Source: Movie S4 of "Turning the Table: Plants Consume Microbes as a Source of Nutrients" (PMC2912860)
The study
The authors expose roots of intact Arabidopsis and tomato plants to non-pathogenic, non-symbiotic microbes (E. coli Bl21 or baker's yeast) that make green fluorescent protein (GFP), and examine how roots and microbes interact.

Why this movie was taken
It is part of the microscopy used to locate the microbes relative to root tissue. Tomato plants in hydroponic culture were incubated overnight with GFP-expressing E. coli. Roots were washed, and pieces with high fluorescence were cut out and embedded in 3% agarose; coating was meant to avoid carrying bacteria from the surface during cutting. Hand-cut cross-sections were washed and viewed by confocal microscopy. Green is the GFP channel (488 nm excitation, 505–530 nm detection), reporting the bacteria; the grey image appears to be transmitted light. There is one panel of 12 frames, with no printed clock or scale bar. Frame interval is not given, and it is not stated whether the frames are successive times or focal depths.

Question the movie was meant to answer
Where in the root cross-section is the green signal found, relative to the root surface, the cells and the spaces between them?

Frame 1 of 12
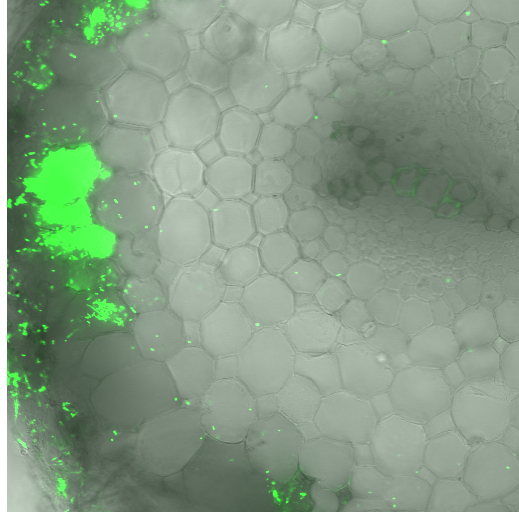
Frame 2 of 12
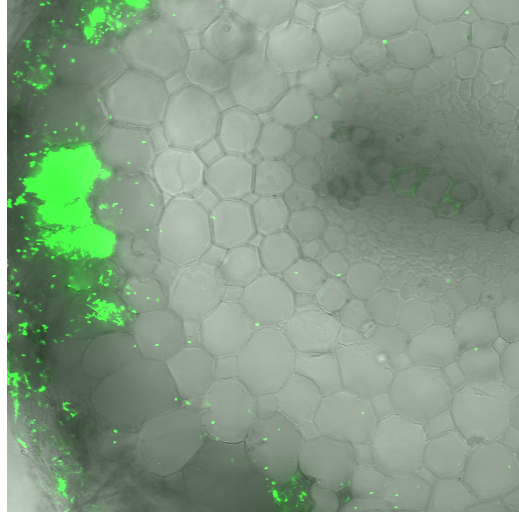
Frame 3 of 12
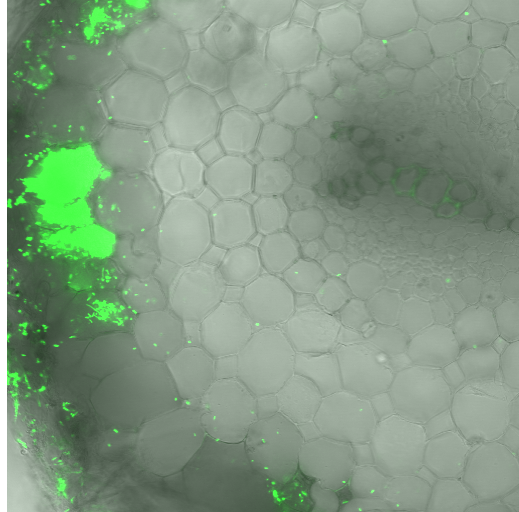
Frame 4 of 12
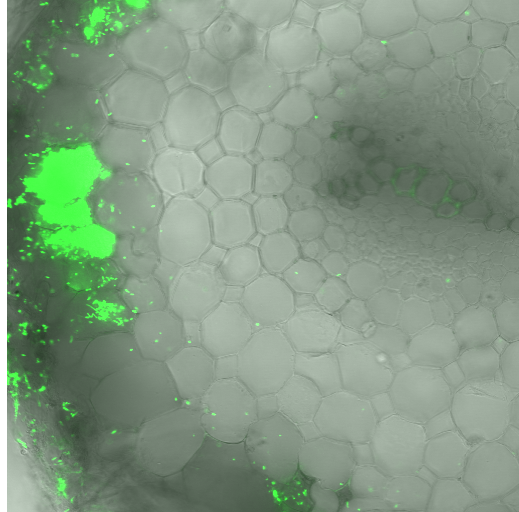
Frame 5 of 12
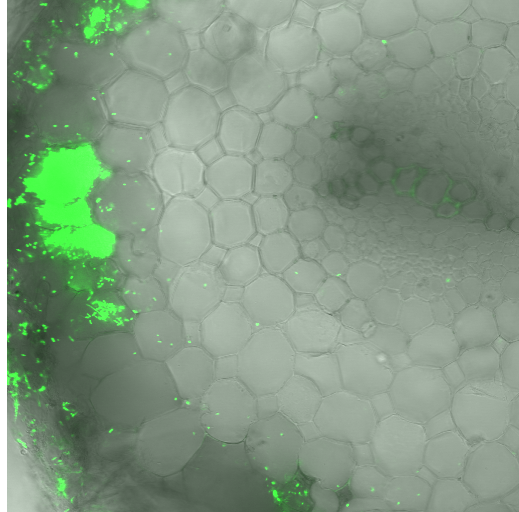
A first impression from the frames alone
A compartment with diffuse GFP haze instead of resolved rods. A rounded patch of steady, diffuse GFP signal persists in all frames, while individually resolved rods rearrange over and around it. Other bacteria at similar positions are sharp. It could be a filled compartment below the focal plane. A more interesting inference is GFP released from broken bacteria and held within a plant compartment, as lysis or digestion of the microbes by the root would produce. The movie alone cannot distinguish these, and plant autofluorescence is also possible.

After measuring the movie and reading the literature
Faint green glow fills one root compartment
In a cut tomato root packed with glowing bacteria, one wall-bounded space shows a smooth, steady green glow with sharp bacteria moving over it, but the movie cannot say whether this is protein spilled from broken bacteria or a still crowd of bacteria just out of focus.

The decisive tests (focusing through the patch, bleaching, a spectrum, an uninoculated section) are not in the paper's movies, so the nature of the haze cannot be settled.

The haze itself is real. In this tomato root section one compartment below the saturated bacterial mass has a steady green level of 68-71, against 14 in clean cortex and 26-40 in neighbours. It is there in 12 of 12 frames without drift, with sharp rods over it. It is not glare: at 15-30 pixels from the mass it stays at 56-60 while the adjoining sector falls from 46 to 27 and the others are at 16-34. It brightens toward its lower wall and stops there.

The ordinary explanation is packed bacteria out of focus, and Movie S3 shows what those look like. They flicker. After matching scale, 0 of 191 overlapping S3 windows were as steady as the patch (lowest 0.099 against 0.032-0.034 of signal), and the measured S3 block has broader edges. In transmitted light the patch is smoother than 27 of 27 windows on the packed mass. These results favour dispersed GFP. Against it, one hand-placed S3 region came close, added blur can imitate the patch, the rim keeps slow structure, many bacteria-poor windows are as rough as packed ones, and still bacteria would not flicker. I put dispersed GFP at 50%, defocused bacteria at 38%, autofluorescence or scatter at 12%.

Free GFP would not mean digestion by the root. The inoculum was very dense and the roots were hand-cut, so bacteria may have broken elsewhere and dead or leaky cells may have filled with protein.

Repeats are weak. Neither other E. coli movie shows a clear case. Two yeast-exposed hairs in S2 are hazy, and of two further raised compartments in S4 only the ring-shaped one is steady.

The paper does not discuss the haze in the passages read, although Fig 2A shows several outer cells evenly filled with faint green. It already argues for degradation. The nearest published result is free-floating mCherry with DNA around bacteria leaving clover root hairs; green remains without intact E. coli are reported in tomato. What is left as new is one unproven compartment.

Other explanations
(1) Packed bacteria above or below the focal plane, about 38%. For: joins a saturated mass; S3 shows packed cells blurring into blocks; slow structure in the rim; extra blurring can match the smoothness. Against: 0 of 191 S3 windows as smooth, and sharper edges. Must be nearly motionless. Not excluded.
(2) Autofluorescence of plant or wounded tissue, about 9%. For: xylem walls are weakly green (95th percentile 34 against 14); no uninoculated section. Against: clean cortex at 14, and the haze sits in outer compartments beside bacteria.
(3) Scatter or halo of the saturated clump, about 3%. Against: plateau in one direction only, rise at the rim, stop at a wall.
(4) Swimming bacteria smeared during the scan: unlikely, because the rods there are sharp and the haze is steady.

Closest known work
Nearest: PMC9775861 (opened): mCherry Pseudomonas in clover, a cloud of free-floating mCherry and DNA around bacteria at a root hair, read as possible degradation by the plant. Same idea, with a DNA stain; different plant, microbe and site.
PMC9375544 (opened): GFP E. coli on tomato and Bermuda grass, 'degraded mass' and, in tomato, green remains with no intact bacteria. Same microbe and host; seedlings watched for days.
PMC2912860 (source, opened): same experiment; claims degradation and prints faintly filled cells in Fig 2A without discussing them.
PMC6164190 (opened): review proposing oxidative degradation and leakage of nutrients from microbes in root cells.
PMC4221784 (opened): 15N and oxidative degradation of Bacillus in Agave.
PMC8150332 (opened): root-hair chemistry; no GFP haze in the passages read.
PMC12862085 (not opened): rhizophagy editorial.
Left as new, if the reading holds: only a wall-confined pool with intact E. coli moving over it after an overnight exposure, in one compartment.

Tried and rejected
Clump halo: rejected by sectors matched for distance. Drift or focal stack: rejected. Packed rods in the focal plane: argued against, not excluded, by transmitted-light texture; that test is one-way because wall-containing windows are as rough as packed ones. Bleaching: patch -4%, rim -14%, ring compartment rising from 57 to 63, so uninformative and not a signature of one common GFP pool. Bottom compartment: structured fluctuation 0.176, so it holds moving bacteria and is not a clean repeat. Ring compartment: 0.015 and 0.028, steady, but its bright rim bleeds into a small lumen. S3 transmitted-light texture: too dim and noisy to help.

